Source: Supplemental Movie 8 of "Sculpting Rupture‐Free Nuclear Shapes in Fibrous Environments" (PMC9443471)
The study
The authors build suspended polystyrene fibres of controlled diameter and spacing, coated with fibronectin, as a simplified model of fibrous extracellular matrix. They drop suspended cells onto them and study cell shape, adhesion, the cytoskeleton, force and the nucleus on one, two or several fibres.

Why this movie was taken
It is the live record of the simplest layout, one cell on one fibre. The on-screen label reads "Single cell spreading on single suspended fiber". The cells are C2C12 mouse myoblasts according to the related figure; the movie itself does not name them. It is a single greyscale panel of optical time-lapse imaging with no fluorescent marker, so the nucleus and cytoskeleton are not labelled. The methods give a 20x objective and one image every 1-3 min for about 1 h, starting around the time the cell suspension is added. No drug treatment is mentioned. The fibre diameter is not stated for this movie. The printed clock (h:min:sec) runs from 00:00:00 to 01:02:00. Scale bar 25 µm.

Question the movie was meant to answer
How does a cell behave on a single suspended fibre over about an hour, and does its shape change?

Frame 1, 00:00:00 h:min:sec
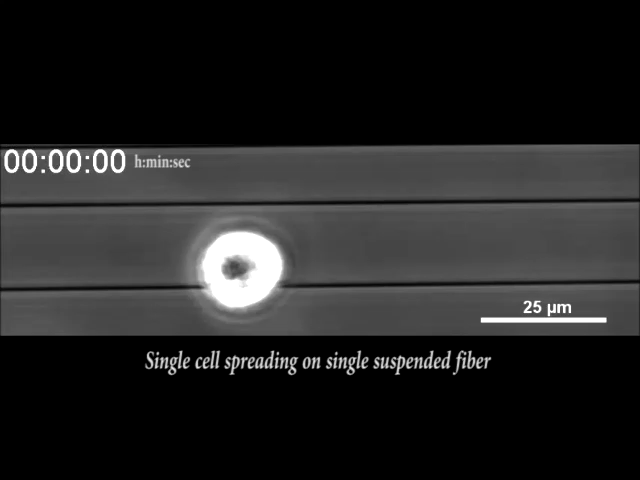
A single cell, probably a C2C12 myoblast, has just met a fibronectin-coated polystyrene fibre hanging in medium, so the fibre is the only solid surface it can grip here. In adherent cells generally, integrins bind fibronectin and cluster, talin and vinculin couple them to actin, and actin polymerisation pushes membrane along the ligand while myosin II pulls back and tensions the cortex. On flat substrates this spreads a cell in all directions; a single fibre offers adhesion along one line only, so the experiment asks whether the cell stays compact or elongates along it, and how quickly.

At this moment the cell is still in its suspended shape: a nearly round body about 16 µm across, held that way by cortical tension, with no protrusion visible along the fibre on either side. Its strong phase-type brightness and halo fit a thick, unspread cell, and the saturation hides the nucleus and organelles; the dark centre cannot be taken as the nucleus. The cell overlaps the fibre off-centre, with most of its body to one side, which suggests early contact, though whether integrins have engaged cannot be seen. The next parallel fibre lies about 5 µm beyond the cell's edge, with no visible contact, so adhesion should be limited to one fibre.

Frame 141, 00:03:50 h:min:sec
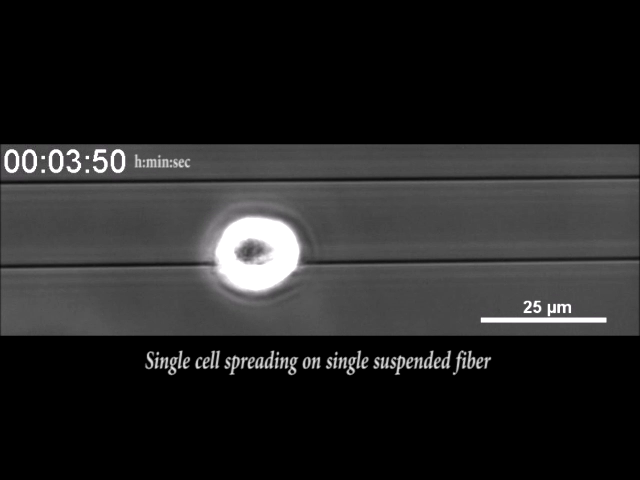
The cell is still in the early attachment phase, but it is beginning to seat itself on its fibre and to lose its round symmetry. Measured against the fibre, which rules out the sideways field drift, its centre has moved from about 3.6 to 1.9 µm off the fibre axis, most of it before 2:50, and its gap to the neighbouring fibre has widened to about 7 µm. Integrin-fibronectin bonds probably form along the contact and draw the body onto the fibre, though passive settling or rolling could do the same.

The cell has also gone from nearly circular to slightly oval, about 5% longer than wide for the first two minutes and about 13% now. The long axis follows the fibre, as expected if adhesion starts to pull against cortical tension. No protrusion is visible at either end, and the body remains thick and bright, so active spreading is not yet evident. Travel along the featureless fibre cannot be separated from drift.

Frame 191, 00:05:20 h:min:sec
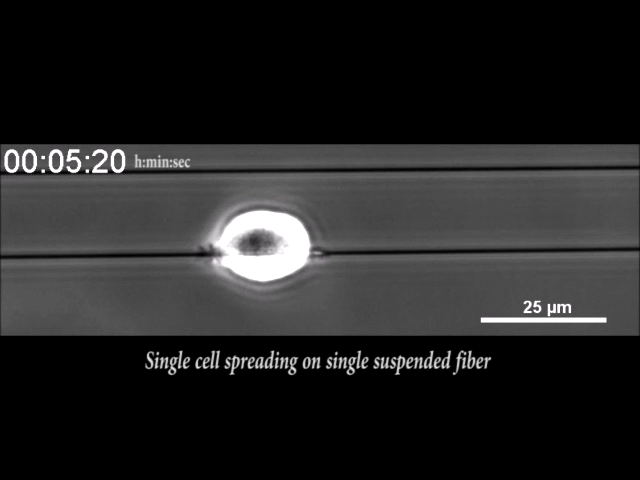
The cell has moved from attaching to actively spreading: it now extends small, irregular protrusions along the fibre from both ends, about 4 µm at one end and 3 µm at the other. The first roughness appears at one end around 4:20-4:30 and at both by about 4:40, and the protrusions stand out clearly at 5:20. Actin polymerisation probably pushes the membrane outward while new integrin-fibronectin bonds hold it, although small pressure-driven blebs could look similar. Because the ligand lies on one line, the protrusions are confined to two opposite poles.

The body follows, lengthening along the fibre from about 17 to 18 µm and narrowing slightly. It is already about 22% longer than wide at 5:10 and about 28% at 5:20, and it tapers toward the fibre. Its seating on the fibre does not visibly progress: the centre stays about 2 µm off the axis until 5:10, and its apparent step to 1.7 µm at 5:20 comes together with a focus shift, which also sharpens the protrusions and enlarges the dark centre. Elongation is therefore the firmer sign of adhesive pulling here.

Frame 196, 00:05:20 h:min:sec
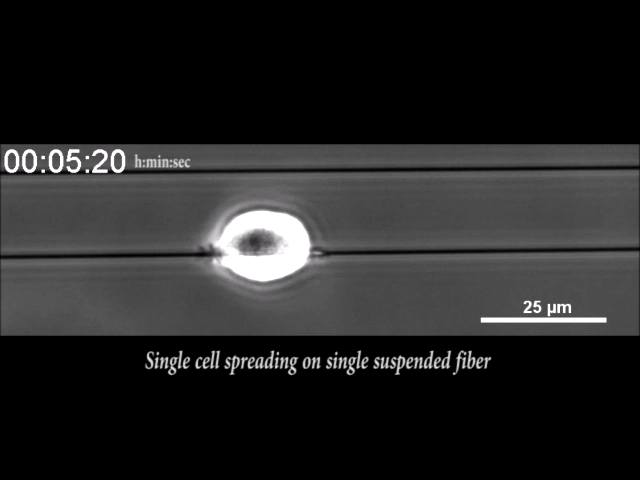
The cell shows no new behaviour here: it keeps the same oval body, the same position on its fibre and the same short protrusions at both poles. The clock still reads 00:05:20, so this is the same recorded moment. The lack of change therefore cannot be read as a pause in spreading or as evidence that the adhesions have stabilised.

Whether the two protrusions are actin-driven extensions held by integrin-fibronectin bonds or transient blebs remains open. Protrusions that persist and lengthen along the fibre at later times would favour anchored spreading, whereas rounding up and retraction within a minute or so would favour blebbing.

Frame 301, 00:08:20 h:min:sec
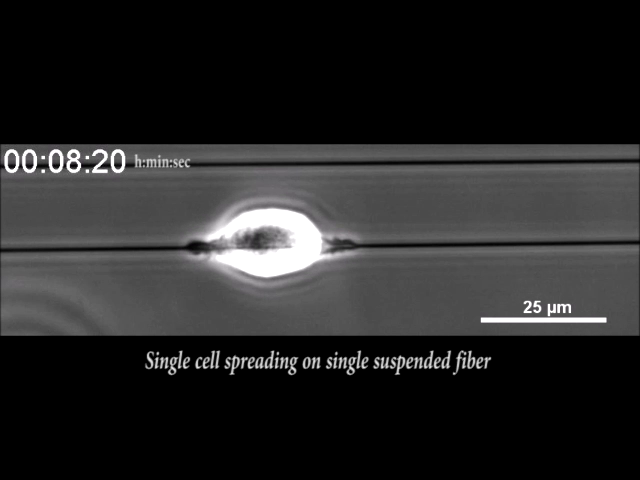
The cell is now spreading steadily along its fibre in both directions. Both protrusions have persisted and lengthened over three minutes without retracting, so its tip-to-tip length has grown from about 26 to 35 µm. This favours anchored, probably actin-driven extension over transient blebs, with new integrin-fibronectin bonds likely holding each advance. The protrusions' ragged outlines and small, changing side projections suggest that the membrane keeps probing, but only extension along the fibre lasts. Both ends contribute, although drift prevents a reliable comparison of their speeds.

The body is following: it changes from an oval toward a spindle, tapering most clearly at the end where it now merges with the protrusion, while its width falls only slightly, to about 14 µm. Tension between the two anchored ends could draw the cortex into this shape, and cytoplasm may be flowing into the taper. Its centre now lies within about 1 µm of the fibre axis, consistent with continued adhesive seating, but the bright middle shows that most of the cell is still thick.

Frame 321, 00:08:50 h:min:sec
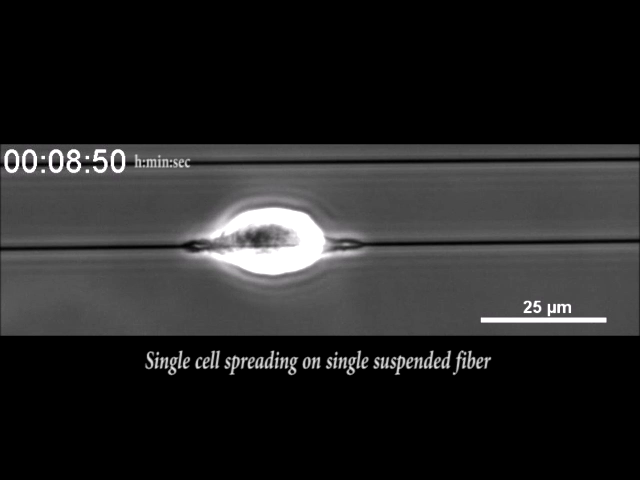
The cell keeps spreading along its fibre at both ends, gaining roughly 2 µm tip to tip in 30 s (about 35 to 37 µm). This at least matches the earlier average of about 3 µm/min, so there is no sign of stalling or retraction. Further anchored growth strengthens the case against transient blebs.

Both protrusions also change form, from ragged, dark projections to narrower spindles with a lighter core between dark edges. Membrane and cytoplasm may be filling in behind the advancing tips and closing around the fibre. However, one protrusion already showed such a core just before 8:20, so its form probably fluctuates. The whole field, bare fibre included, also darkens in a single step at 8:30, which exaggerates the contrast. A single view cannot show whether the membrane fully wraps the fibre.

The body lags: it remains thick, narrows by no more than about 0.5 µm, and stays nearly as far off the fibre axis as before. Extension at this stage therefore comes mainly from the poles.

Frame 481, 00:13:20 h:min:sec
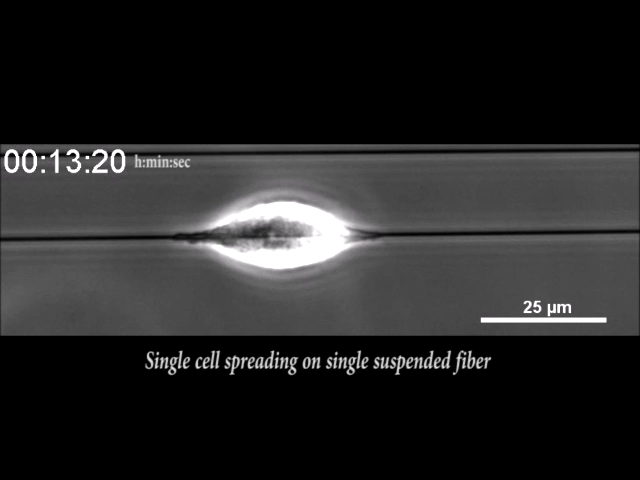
The cell body is now catching up with its tips. Over 4.5 min it lengthens from about 24 to 28 µm and its blunt end becomes tapered like the other, turning the oval into a nearly symmetric spindle. It advances into the protrusion at that end, probably as cytoplasm flows in under tension between anchored tips. Its width stays near 13.5 µm, so the cell's middle remains thick.

Tip extension slows to about 1 µm/min (37 to 42 µm overall), perhaps because membrane tension and the load of drawing the body along now oppose actin polymerisation. The tips keep changing form, with crossed outlines, knots and short off-fibre spikes that vanish within a minute or so. The smooth form at 8:50 was thus temporary, not settled closure around the fibre. Protrusions coil around suspended fibres in other studies, which could explain these shapes, but rotation is not resolved here.

The body now straddles the fibre, its centre essentially on the axis, supporting continued adhesive seating.

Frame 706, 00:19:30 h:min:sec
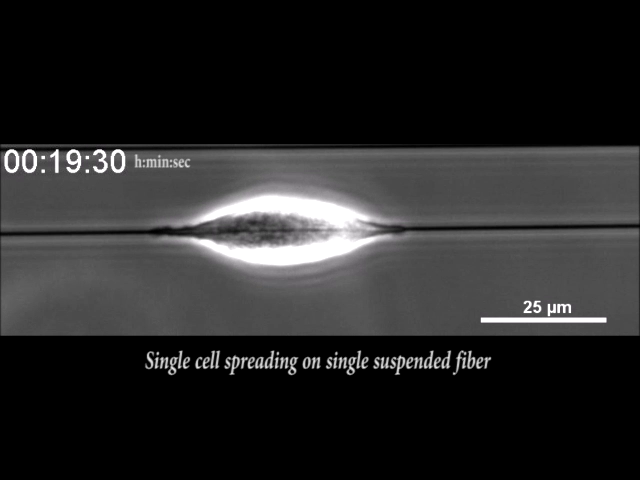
The cell spreads in bursts, stretching its body into a longer spindle. Its span stays near 42-44 µm until about 16:20, with one tip advancing and then slipping back slightly, before both tips extend and it reaches about 51 µm by 19:30. The later rate, about 2-3 µm/min, approaches that of the early phase, so the slowing noted at 13:20 was temporary, not a steady decline. A refocus at 17:00 sharpens both tips at once and may exaggerate how abruptly this burst starts, but extension continues well beyond it. Adhesions may have needed to strengthen before actin polymerisation could advance again, but neither is visible.

The body lengthens from about 28 to 36 µm, and its blunter end draws out most after 16:20, so cytoplasm follows the tips closely. Width stays near 13.5-14 µm. If volume is roughly constant, this added length implies thinning in the unseen depth direction. The larger grey, granular interior, with less saturation, fits that thinning, although the refocus contributes. The smoother outline may reflect surface folds being pulled out to supply membrane.

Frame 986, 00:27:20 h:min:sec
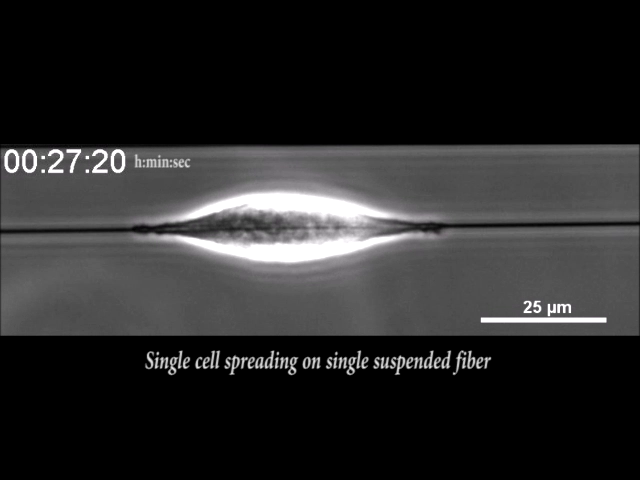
The cell keeps elongating along its fibre, but the burst ends early. Its span grows from about 51 to 55-56 µm by 20:50, still near 3 µm/min, then slows to roughly 1 µm/min and reaches about 62 µm. One tip almost stops after 20:50 while the other keeps advancing about 5 µm. This difference is probably real, because granules in the middle of the body shift by less than 1 µm along the fibre meanwhile. Local adhesion strength or actin assembly may differ between the poles, although rising membrane tension could slow both.

The body follows, lengthening from about 36 to 44 µm, and its flanks near the tips become drawn in, as expected for cortex under tension between two anchors. Width stays near 14 µm, so with constant volume the unseen depth must shrink. The granular interior extending farther toward the advancing end, where saturation fades, supports thinning there. Both tips still form transient knots and split outlines, so probing continues, but coiling remains unresolved.

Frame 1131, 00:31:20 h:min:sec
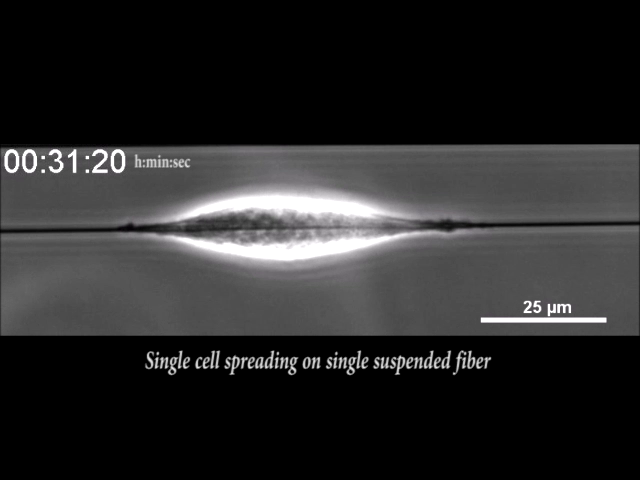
The cell enters another fast, lopsided burst of extension, growing from about 62 to 74 µm tip to tip in 4 min. One pole leads, reaching about 5 µm farther by 28:40 (near 4 µm/min), then slowing as it thins into a slender process along the fibre and stalling after 30:40. The other pole gains only about 3 µm, in two steps before 28:40 and after 30:00. The unequal growth suggests local differences in actin assembly and adhesion at the poles. Membrane tension could contribute too if it differs between them: other adherent cells can sustain tension gradients (PMC12657936), and how fast tension spreads varies between cell types (PMC11580022).

The body lags behind the leading tip, lengthening by only a few micrometres, so this gain comes mainly from a thin extension that needs little cytoplasm. A swelling behind its end may be membrane or cytoplasm moving outward. The body's width falls slightly, from about 14 to 13 µm, consistent with continued thinning. The weaker halo is not good evidence for it, because it appears in a single step at 30:50 that probably reflects focus.

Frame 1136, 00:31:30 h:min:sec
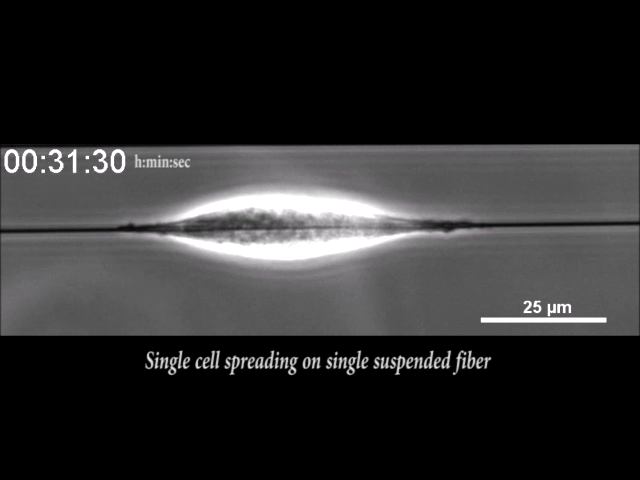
The cell holds its stretched spindle on the fibre, with no measurable extension or retraction at either pole. Even at its fastest rate, near 4 µm/min, it would gain only about 0.7 µm in 10 s, so this cannot be read as a pause. Both tips keep their places, which suggests that their anchorage is holding over these seconds.

The small knot behind one tip loses its short spikes and becomes a flatter thickening along the fibre, and the bump at the other tip also looks slightly lower. The membrane there may be folding its brief side projections back, since they find no ligand off the fibre. The bright rim around the body broadens in the same step, but the background and the bare fibre brighten with it. This is therefore a change in illumination or display, not cell thickening. The body's outline stays about 13 µm wide, so its shape gives no sign of a change.

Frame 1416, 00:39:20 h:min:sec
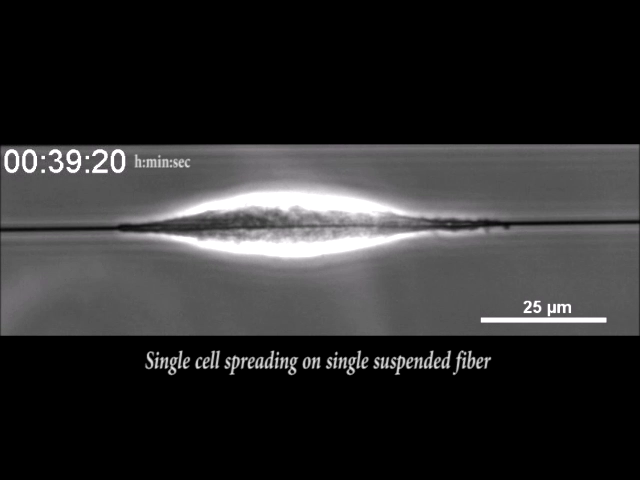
The cell's spreading slows: its span grows only from about 74 to 78 µm in nearly 8 min, much slower than the last burst. Most of this gain comes between 34:00 and 36:40, after a stall and before another. Growth is therefore still episodic, but this burst adds less length, possibly because membrane tension and cortical contraction increasingly oppose actin-driven extension.

The poles still differ. The leading pole advances about 4 µm, while the other slips back 1-2 µm by 34:00 and then recovers, ending near its starting place. Its anchorage is thus not fixed, perhaps because young adhesions release and re-form. The leading process splits into strands beside the fibre, smooths, then becomes ragged again with a small knob at its tip, so probing continues without resolved coiling.

The body stays about 13 µm wide, and its granular contents rearrange without clear net flow, so further thinning is not evident.

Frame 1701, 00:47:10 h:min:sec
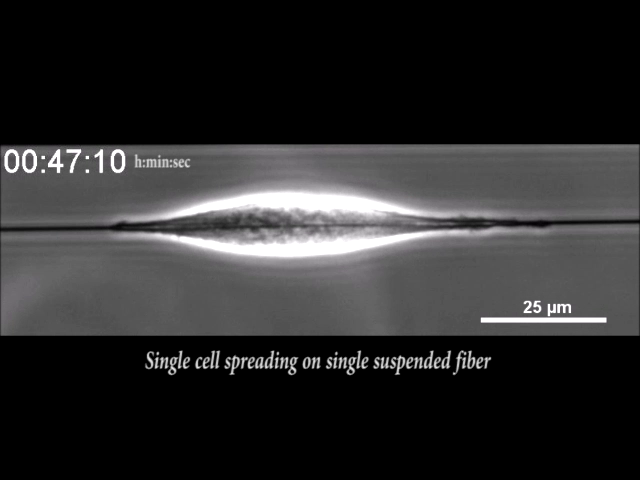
The cell resumes elongating: its span grows from about 78 to 88 µm. The leading pole supplies nearly all of this. It pauses until 40:40, advances about 3 µm by 42:00, slows, then gains about 5 µm after 44:30, reaching roughly 2 µm/min or more. The other pole gains only about 1 µm. Membrane tension therefore has not capped spreading; episodic actin assembly and adhesion at one tip probably set the pace.

Short spikes rise off the leading process around 40:40 and on changing sides at 44:30 and 45:50, then flatten as a slender tip extends along the fibre. Only growth along the ligand persists, though coiling remains unresolved.

The body stays about 13 µm wide and hardly lengthens, so little cytoplasm need follow the thin process. Straight lines running from that process into the body suggest taut cortical edges or actin bundles, which cannot be distinguished without labels.

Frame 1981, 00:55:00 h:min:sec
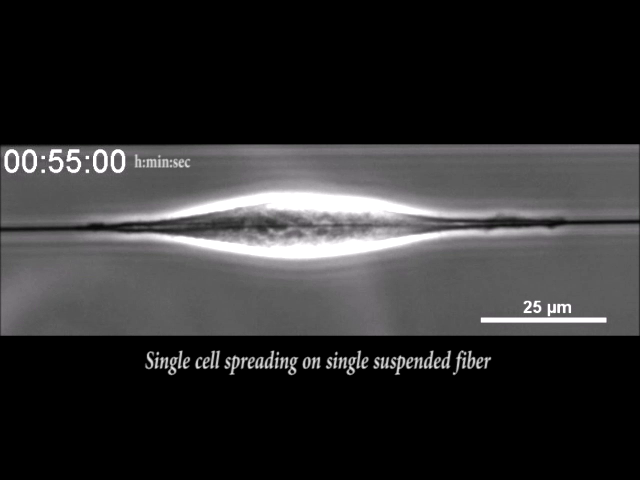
The cell keeps elongating, from about 88 to 97 µm, but its poles swap roles. The formerly slow pole now supplies most of the gain, advancing about 6 µm, largely before 51:10 and again between 52:30 and 53:40, and drawing its short end into a slender process. The former leader first slips back about 2 µm by 49:50, then recovers and ends about 3 µm ahead, mostly after 53:40. The 47:10 suggestion that one tip sets the pace therefore held only for that period: actin assembly and adhesion probably change locally at both poles. Retraction at one pole during advance at the other could also reflect competition for membrane or force balance through the cell, which this record cannot separate.

The process that slipped back still probes, forming a hooked tip at 52:30 and a tuft beside the fibre at 53:10 that has largely flattened by 55:00. The body stays about 13 µm wide, with shifting granules but little net change, so the added length again comes mainly from thin processes.

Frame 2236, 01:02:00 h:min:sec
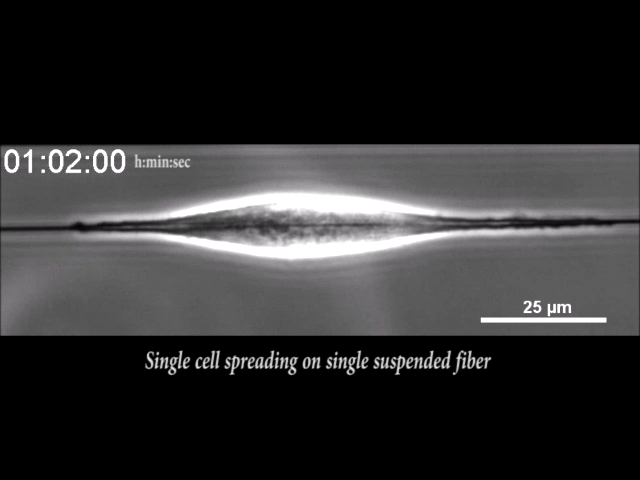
The cell is still elongating when the record ends: its span grows from about 97 to 108 µm. Both poles extend together at first, one by about 2 µm and the original leader by about 3 µm by 56:10-57:00. The first then stops and slips back slightly, ending in a compact dark knob. The original leader also slips back under 1 µm by 57:20, then takes the lead again and adds about 7 µm at near 1.5 µm/min, though its thin tip is hard to separate from the fibre. The poles can thus advance together as well as separately, which fits local, changing control of actin assembly and adhesion better than a strict trade-off between them. The leading process raises a loop off the fibre at 56:00-56:10 that is gone by 56:40, so lasting growth still follows the ligand.

The body stays near 13 µm wide, and its granules shift without clear net flow. Over about an hour, the round, 16 µm cell has become a spindle with two long, thin processes. Most of the later lengthening came from those processes, and no stable final length was reached.

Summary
On a suspended fibre, a cell finds adhesive ligand along one line only. Integrin-fibronectin bonds probably anchor actin-driven protrusions while cortical tension resists; the movie labels none of these. The cell begins round, about 16 µm across (00:00:00). It seats itself toward the fibre by 3:50 and extends protrusions from both poles by 5:20. They persist and lengthen (35 µm tip to tip at 8:20), and the body follows, becoming a spindle by 13:20 and reaching 51 µm overall at 19:30.

The body's apparent width falls early to about 13-14 µm and then changes little. Later growth comes increasingly from thin processes: about 74 µm at 31:20, 78 µm at 39:20 and 108 µm at 1:02:00. Extension is episodic, up to about 4 µm/min, with pauses and small retractions; the leading pole changes after 47:10 and again near 54:30. Side projections flatten or vanish, so lasting growth follows the ligand.

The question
For this one cell, the movie answers clearly that shape changes: a rounded cell becomes an elongated spindle with two polar processes. Frames at 00:00:00, 8:20, 19:30, 39:20 and 1:02:00 show the sequence. The cell stays on its fibre and spreads from both poles, with no visible attachment to the neighbouring fibre, which leaves the field after about 17 min.

It answers behaviour only partly. The cell is still lengthening at the end, so its final shape is unknown, and drift along a featureless fibre hides net migration. Adhesions, cytoskeleton, force, nucleus and depth cannot be read. Another cell, on a 200 nm fibre in Supplemental Movie 9, follows a similar course within an hour, but two cells cannot show how typical this is.

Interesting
1. The poles extend unequally, one sometimes slipping back as the other advances (49:50). They do not strictly alternate: minute-by-minute speeds at the two poles are essentially uncorrelated. This favours local actin and adhesion control over simple competition for membrane. Tension may still act locally, since adherent cells can sustain tension gradients (PMC12657936). I am confident of the unequal growth, not its cause. Image LifeAct, paxillin and a tension probe at both tips, then cut one process by laser.

2. The body at least doubles in length after 8:20 while its apparent width barely falls. It may flatten in depth, gain volume, or have its width limited by the nucleus. Confidence is low to moderate, because the halo may inflate width; the cell in Movie 9 does narrow as its labelled nucleus elongates. Three-dimensional imaging with cytoplasmic and nuclear labels would distinguish these.

3. The processes form transient knots, spikes and an off-fibre loop (56:10). These could be coiling, ruffles or failed lateral probing. C2C12 protrusions on similar fibronectin-coated fibres do coil, with ruffles above the fibre that follow the coiling (PMC10497540), so the first two may be one process. The transience is fairly sure; coiling is not resolved here. Fast light-sheet imaging of labelled membrane, with fibre diameter varied, would test it.

